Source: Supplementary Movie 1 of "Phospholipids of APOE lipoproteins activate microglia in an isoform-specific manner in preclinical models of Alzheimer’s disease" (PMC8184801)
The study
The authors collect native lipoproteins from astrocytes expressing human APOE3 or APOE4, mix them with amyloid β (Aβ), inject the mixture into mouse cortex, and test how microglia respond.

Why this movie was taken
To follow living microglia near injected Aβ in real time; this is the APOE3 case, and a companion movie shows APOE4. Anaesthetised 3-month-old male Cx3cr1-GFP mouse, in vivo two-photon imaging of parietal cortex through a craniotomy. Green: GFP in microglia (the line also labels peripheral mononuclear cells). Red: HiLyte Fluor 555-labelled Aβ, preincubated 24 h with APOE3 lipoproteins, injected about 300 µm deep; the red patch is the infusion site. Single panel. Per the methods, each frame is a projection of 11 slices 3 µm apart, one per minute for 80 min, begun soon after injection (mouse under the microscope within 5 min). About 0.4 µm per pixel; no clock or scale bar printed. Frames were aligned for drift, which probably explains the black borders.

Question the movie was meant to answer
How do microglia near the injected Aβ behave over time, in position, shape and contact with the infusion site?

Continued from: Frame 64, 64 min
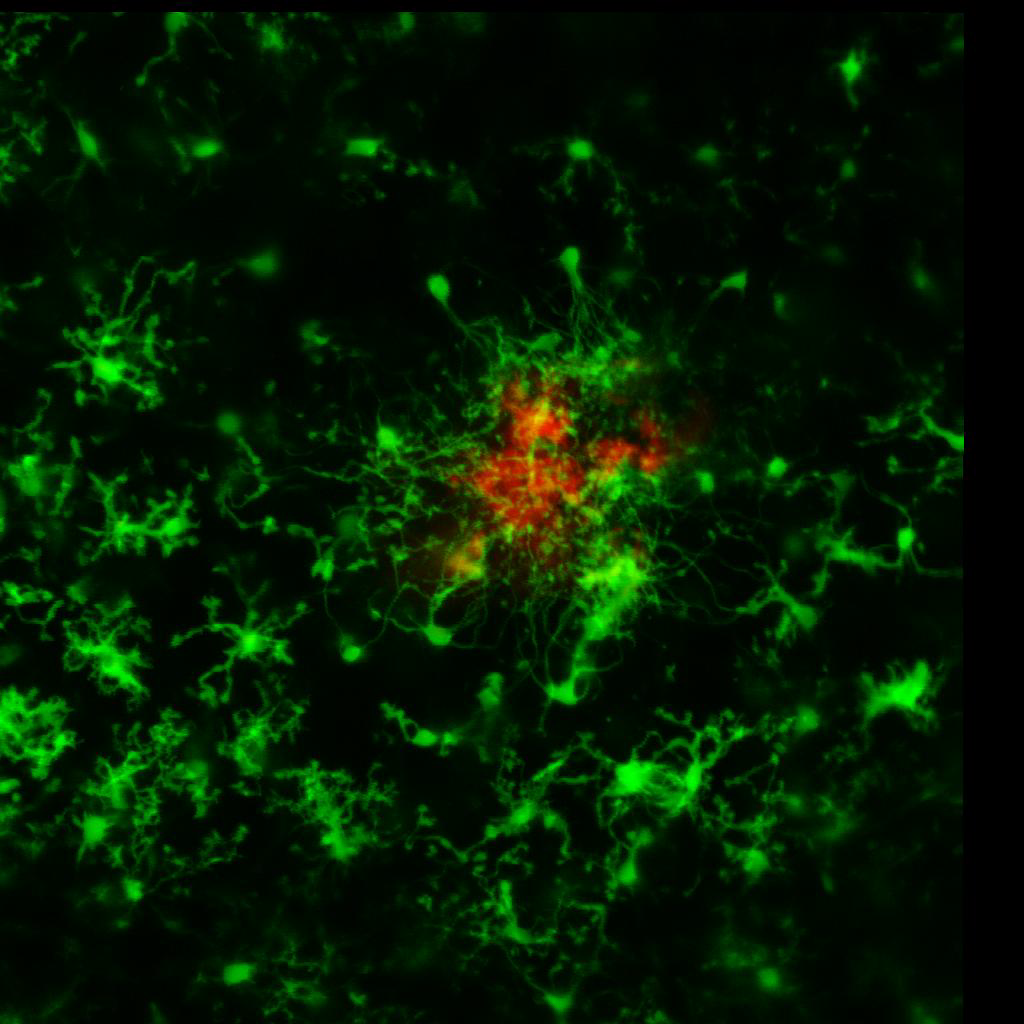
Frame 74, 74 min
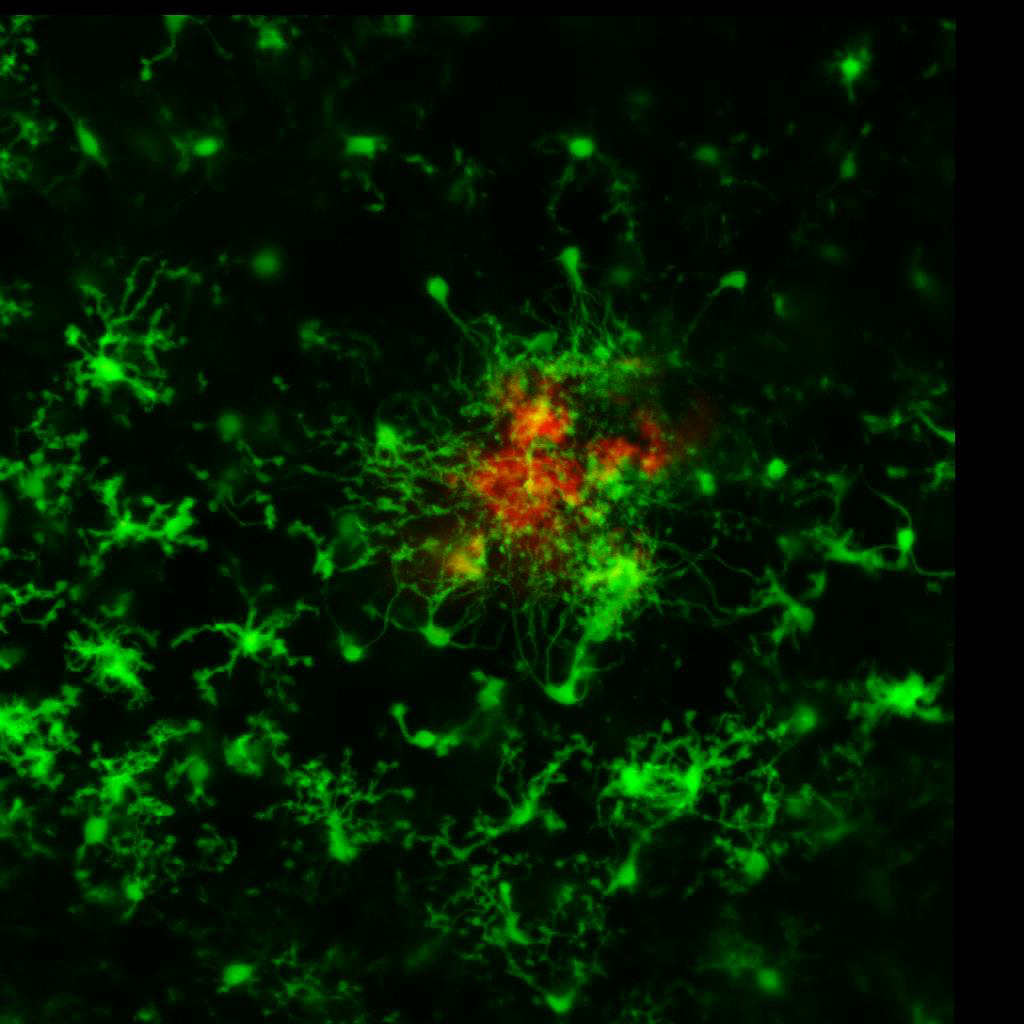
Microglia are still doing two jobs in parallel: those touching the Aβ hold their anchored processes, and those to the lower left rebuild their arbors without moving. The fan, rim mesh and thick bundle all persist, so these contacts outlast the branches of surveying cells, probably because adhesion or a continuing cue stabilises them.

Among the surveyors, one cell spreads a dense tuft into separate, bulb-tipped branches, most clearly from about 69 min, while its neighbour gradually loses its upward branches and becomes compact. A ruffled cell farther left also opens its dense lobe. Neighbours changing in opposite ways again favour local actin control over a shared wave of activation, although branches leaving the imaged slab could contribute.

At the target below the deposit, the left-hand cell lets go: its jointed arm reaches the clump until about 68 min, then draws back and leaves a clear gap by 72 min. The right-hand cell keeps its basket of processes on the clump, so this target is now held mainly by its nearest neighbour, with no new convergence.

Bodies near the Aβ remain in place during this interval, including the one that had earlier drawn up toward the root of its bundle, so that shift has stopped rather than grown into migration. The main Aβ mass keeps its outline, without evident bulk clearance.

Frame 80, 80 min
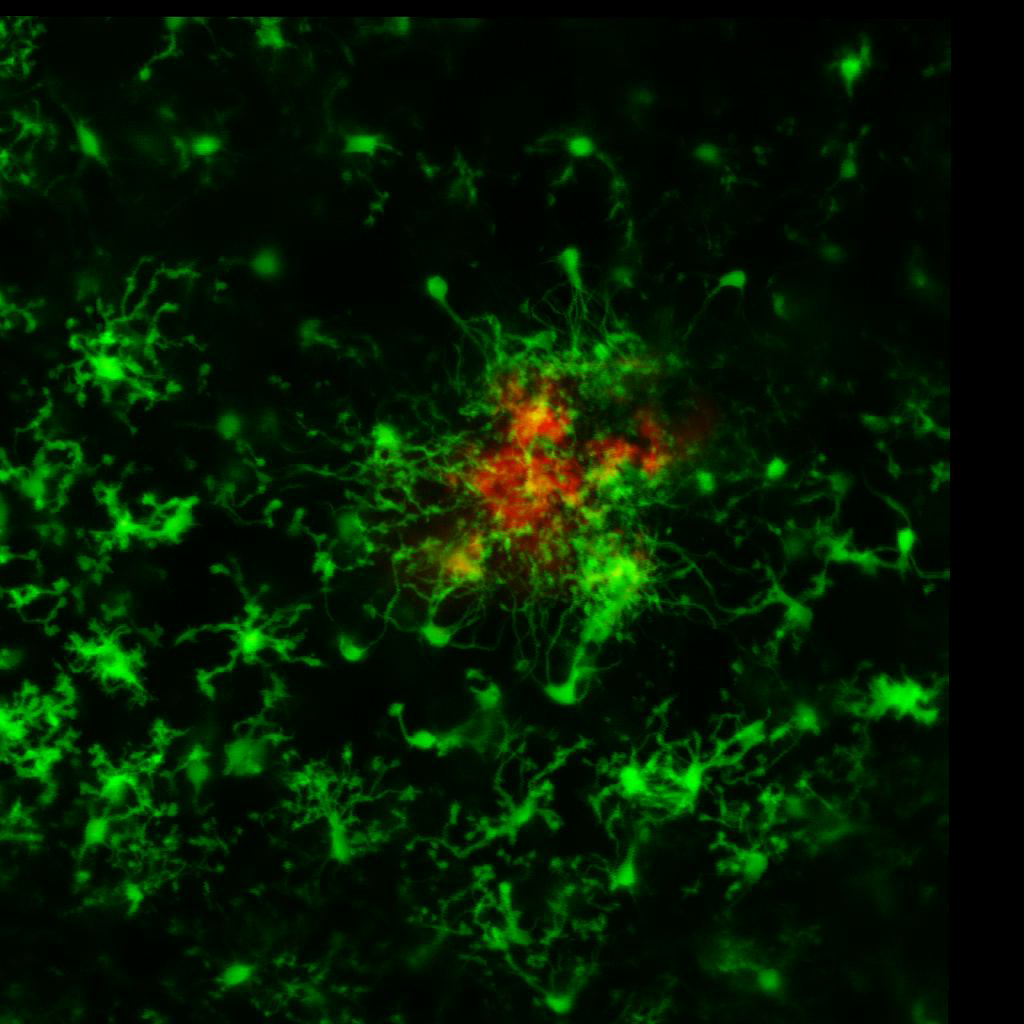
Microglia finish the recording with their processes anchored on the Aβ, while surveyors beyond still reassign branches. To the lower left, a compact cell with short, knobbly branches extends a beaded arm into the gap below its star-shaped neighbour. The arm appears faintly around 76 min, is clear by 78 min and persists to 80 min, while the body stays put and looks smoother as its short branches fade. The cell probably shifts membrane and actin into one new arm, though a slight focal change could contribute. The arm points toward unoccupied space more than the deposit, as in ordinary surveillance.

Just above the deposit's fan, another microglia loses much of one of its two arched arms but keeps the other, by retraction or loss from the slab.

The fan, rim mesh and thick bundle remain, and nearby bodies hold position in these last minutes. Over 80 minutes, this APOE3 case shows rapid, lasting process contact and one body that drew up about 17 µm toward the root of its bundle, without general migration. The main Aβ mass keeps its shape but ends nearly a third dimmer, while a patch at its lower left, where GFP overlaps, has brightened. Simple bleaching would not brighten a patch, but focus or slow movement of Aβ could, so uptake remains possible and unproven. The movie cannot separate Aβ or APOE3 effects from injury.

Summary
Microglia survey the cortex with actin-driven processes and can direct these to a local target while the cell body largely stays put. At 0 min, cells around the Aβ are already polarised, with processes meshed at its rim. Fine GFP-bearing tips then fill the deposit's empty middle at a steady pace until about 20 min, after which contact is mostly held; processes on its right flank and lower right go on thickening, the lower right to the end. The neighbour just below draws its spindle-shaped body up to the root of its thick bundle, about 16 µm over the first 35 min, then stops, ending roughly 12 µm nearer the Aβ. Twice, cells converge on a point with no visible labelled Aβ: left of the deposit at about 16-21 min, and below it at about 38-44 min. Many recruited tips withdraw within ten minutes, but each site keeps a compact knot of processes to 80 min. Purine signalling probably guides these responses, with adhesion or a continuing cue stabilising contact. More distant cells extend and retract branches in place.

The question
The movie partly answers it. In position, most bodies hold within about 5 µm; the bundle-bearing cell shifts or rounds up toward the deposit (0-40 min). In shape, several contacting cells end with processes mainly on the Aβ-facing side, while distant cells remain branched and change individually. In contact, processes infiltrate the Aβ over about 20 min and stay to 80 min. The main Aβ mass broadly keeps its shape, but its middle dims by nearly a third and a faint fringe at its upper right is mostly lost, so bulk clearance is not evident; bleaching, focus and dispersal could all contribute. Uptake is unresolved in these projections. One injection without a vehicle control cannot separate Aβ or APOE3 effects from needle injury.

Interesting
1. Microglia make sudden convergences away from labelled Aβ (16-21 and 38-44 min). At the later site, tips condense into a bright clump that the right-hand cell still holds at 80 min, while the left-hand cell lets go between about 68 and 72 min. The companion APOE4 movie shows several such events, so they are not specific to APOE3. The convergence is clear, its cause unknown; brief ATP release from a dying cell, small leak or laser damage is possible. An extracellular ATP sensor, a vessel or cell-death label and P2Y12 blockade could test this.

2. Contacting microglia lose branches facing other directions: the cell above and to the left drops its long arched branch by about 54 min, and the bundle-bearing cell retracts its rear end and becomes a compact body with one trunk. They may reallocate membrane to the target, perhaps as a step before migration. Confidence is moderate, since branches can leave the slab and a rounding body can look like a moving one. Full z-stacks over many hours and a vehicle injection would test this.

3. The deposit's lower-left patch gains both GFP (by about half) and Aβ signal (by about a tenth) while the rest of the Aβ dims. Bleaching alone would not do this, so a cell may be loading Aβ there, but confidence is low because a focal change or slow movement of Aβ could produce it. Single-slice analysis, a pH-sensitive Aβ label and lysosome staining in fixed tissue would test uptake.

